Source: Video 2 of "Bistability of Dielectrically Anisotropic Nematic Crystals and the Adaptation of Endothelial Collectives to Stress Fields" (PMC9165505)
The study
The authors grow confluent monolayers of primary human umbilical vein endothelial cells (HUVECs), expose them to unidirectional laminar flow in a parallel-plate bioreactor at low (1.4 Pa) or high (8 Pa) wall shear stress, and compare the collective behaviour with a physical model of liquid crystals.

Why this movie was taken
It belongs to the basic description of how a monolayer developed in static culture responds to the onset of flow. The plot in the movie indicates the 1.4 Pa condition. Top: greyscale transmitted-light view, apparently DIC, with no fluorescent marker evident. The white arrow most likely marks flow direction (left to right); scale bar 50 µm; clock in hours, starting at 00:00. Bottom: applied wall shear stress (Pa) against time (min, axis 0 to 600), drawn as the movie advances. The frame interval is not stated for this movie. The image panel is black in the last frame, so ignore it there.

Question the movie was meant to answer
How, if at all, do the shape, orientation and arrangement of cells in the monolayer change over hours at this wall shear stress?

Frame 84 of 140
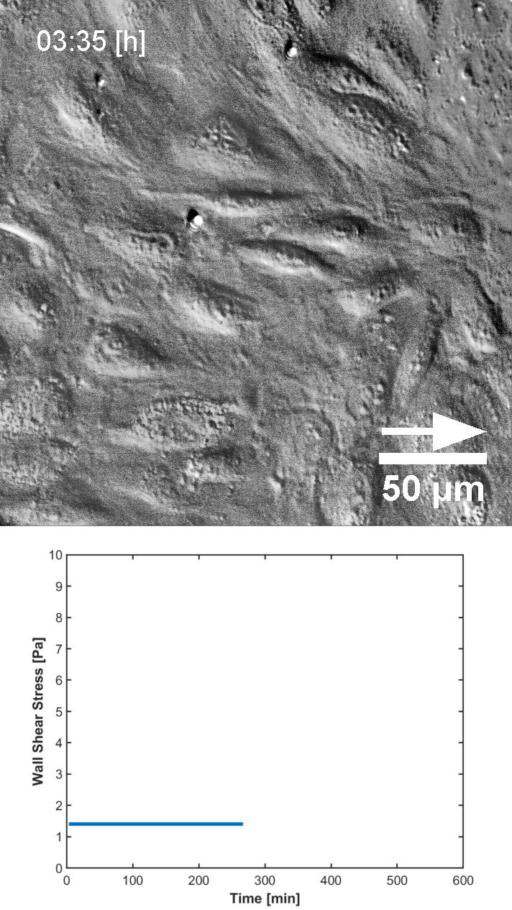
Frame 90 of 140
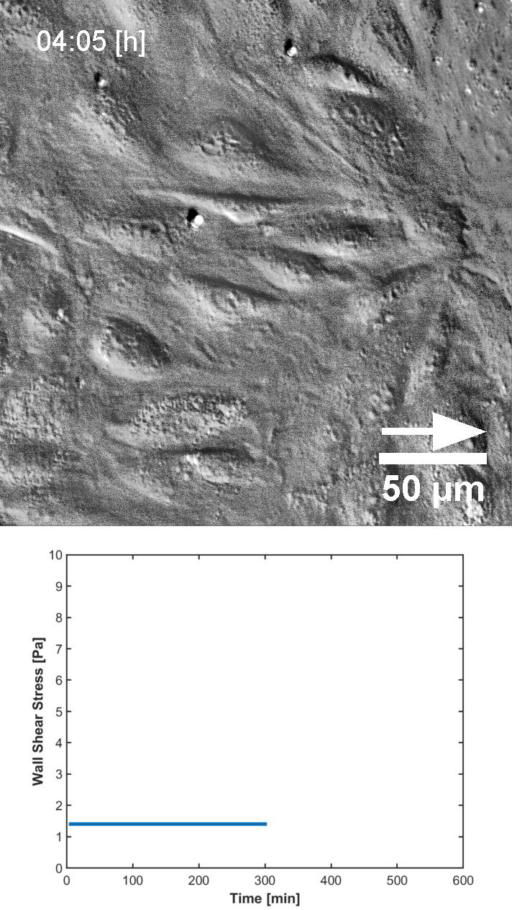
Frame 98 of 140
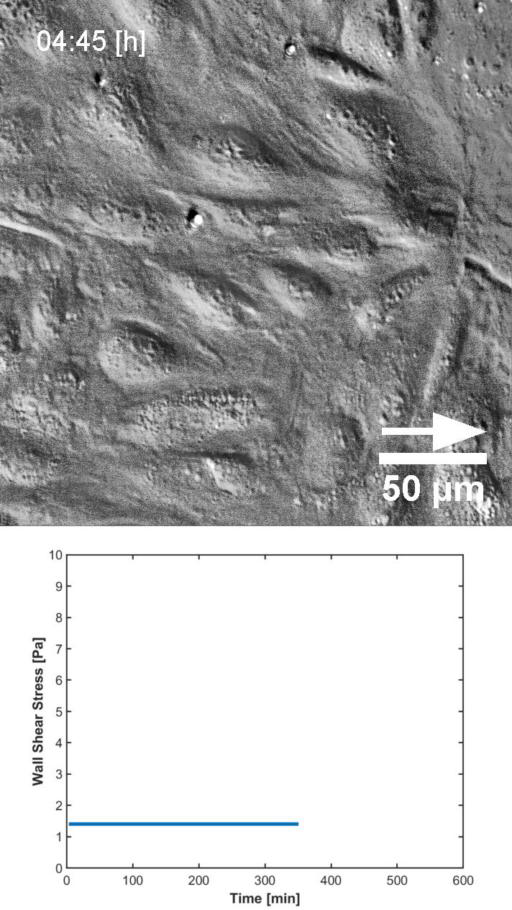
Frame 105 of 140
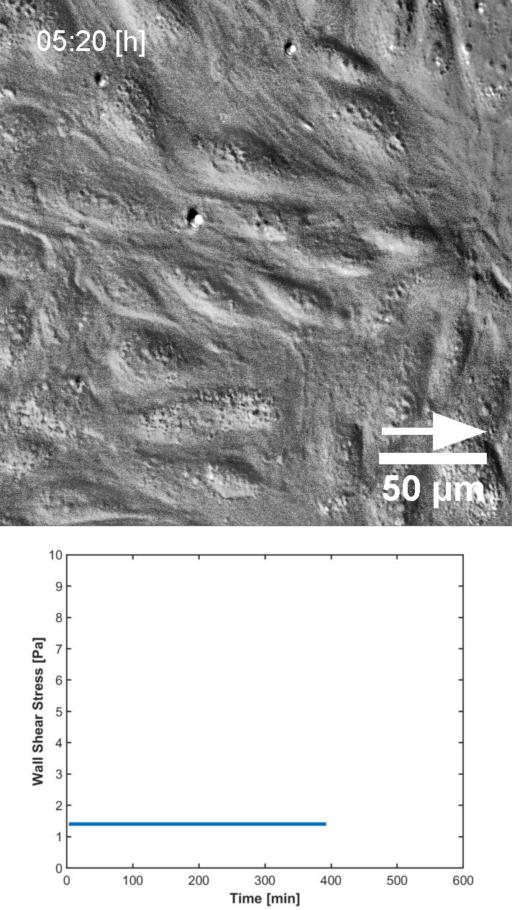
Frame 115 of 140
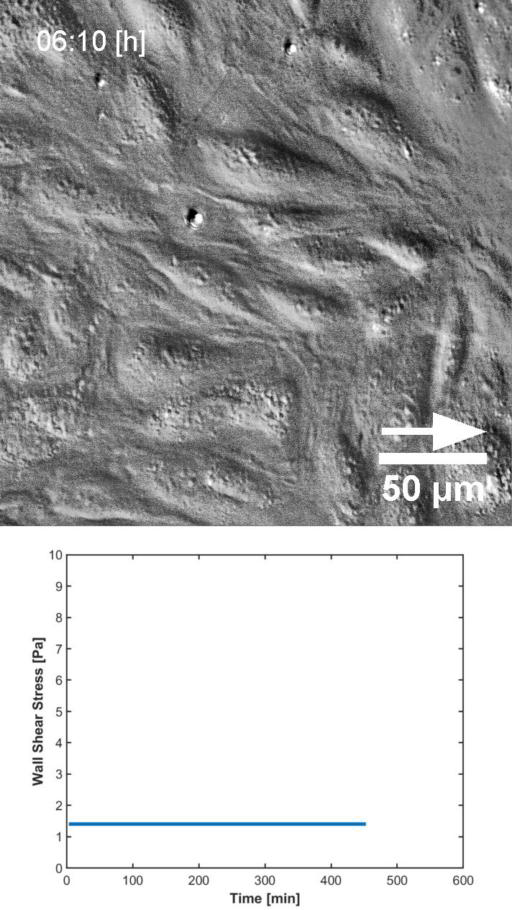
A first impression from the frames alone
A cross-flow domain persists for hours beside streamwise cells, with an abrupt, nearly right-angled boundary. Seen: a slender cell lies almost across the flow from about 03:35 to 08:00. From about 04:35 a second cross-flow band with fine parallel lines forms upstream of it, while adjacent cells lie along the flow. The axis changes over roughly one cell width instead of bending gradually. Inference: parallel and perpendicular states may both be locally stable at 1.4 Pa, with packing and actomyosin tension choosing between them. My summary measured a turn toward cross-flow order in the same study's 8 Pa movie, so this patch could be a small pocket of that state appearing at low shear. Static packing or an inherited domain is the simpler explanation.

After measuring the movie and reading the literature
Cross-flow cell beside streamwise cells
In one sheet of vessel-lining cells under gentle flow, one slender cell lay across the flow for over four hours and a strip beside it for about two, most simply as local leftover disorder rather than a second stable state.

The claim of a second stable state could not be tested properly: there is one field, no static DIC control, no actin and no shear step. What could be measured speaks against it.

At 1.4 Pa the sheet turns partly along the flow: streamwise area rises from about 0.11 to over 0.30. At the lower right one slender cell stands across the flow. It is real: its flanks trace at 73-89° in 8 of 8 sampled frames between 84 and 136, although by eye it leans more at first, about 64-67°. It is visible as a strip from about 01:15-01:50 and has not turned by 08:00. The band with fine lines beside it is less durable, cross-flow only from about 04:40 to 06:40. The cell persists; the domain does not.

The edge of the band is abrupt, 23-34 µm, about one cell width. But abrupt edges are ordinary here: the field has 5-13 comparable swings per frame within the first 40 minutes and 8-11 while the band exists. Sharpness is thus not evidence for a special boundary. Nor does cross-flow tissue spread: its share is about 0.2 at both ends, while the same measure rises from 0.23 to 0.70 in the 8 Pa movie.

Tissue directly below the band was cross-flow from time zero for nearly seven hours, so the band looks like an extension of an older patch. This does not cover everything. Early cross-flow blocks generally did not last: 0 of 56 stayed so over the first two hours. And the slender cell's own site held round cells at first, so that cell took its shape during flow, with one flank steepening away from it. That part stays unexplained.

Among five other movies none repeats the condition. S5 and S6 show orthogonal mosaics after shear is lowered. The paper does not describe the pocket. In Fig. S12, 0 of 144 cells at 1.4 Pa lie above about 72°, so this cell lies outside the published spread but within the static one; Fig. 5h puts 1.4 Pa order near 0.5, not complete. A later aortic study describes perpendicular walls that persist and decay, with large variation in small fields.

My reading is residual disorder plus local crowding, about 70%. Orientation and timing are seen; cause is inferred. One cell in one field carries no wider claim.

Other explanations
(1) Local bistability, a pocket of the 8 Pa state at 1.4 Pa: about 5%. The tests it needs (many fields, cell-level angles, shear step) could not be run. Those that could came out against: sharp edges are as common at the start, the band reverts, area is flat, angle histograms are two-peaked from the start (where the bias correction favours 0/90). For: 1 cell elongates across the flow and stays.
(2) Wall between nematic defects or actin-tension support: about 15%. For: fine parallel lines and a known string mechanism. Against: my defect positions are noisy (9-10 of each sign, scattered); no actin or stress here. Overlaps with the best explanation.
(3) DIC artefact: about 3%. The bias is strong but diagonal, and the cell leans the other way; both flanks trace it.
(4) Unresponsive, for example senescent, cell: untested, about 7%. It does elongate, which the paper says senescent cells fail to do.

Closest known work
PMC12518141 (opened; Nat Phys 2025), nearest: aortic endothelial sheets under about 20 dyn/cm² (2 Pa). Same: perpendicular walls/strings bound to defects persist and later decay while the sheet aligns, and fields under 500 x 500 µm vary greatly. Differs: millimetre fields up to 64 h; perpendicular is a costly state, not a second stable one. Left as new: only a single-cell view in HUVECs of 1 slender cell becoming cross-flow during flow.
PMC9165505 (opened, source): parallel at 1.4 Pa, perpendicular at 8 Pa; no coexistence at one constant level described.
PMC7005002 (abstract only): lymphatic cells perpendicular at maximum wall shear stress; different cause.
PMC11059169 (abstract only): stress and cell axis misaligned in epithelium.

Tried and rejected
Raw structure-tensor angle: DIC bias. Bimodality test: two-peaked from the start and favoured by the correction. Defect counting: too noisy. Domain lasting to 08:00: band gone. Unusual sharpness: rejected by the swing count. General inheritance of early patches: not supported (0 of 56 blocks over 2 h). Debris tracking for drift: failed, jumped; phase correlation used only at frames 120-124. Growth of cross-flow area: absent here, while the same measure rises from 0.23 to 0.70 at 8 Pa (positive control).

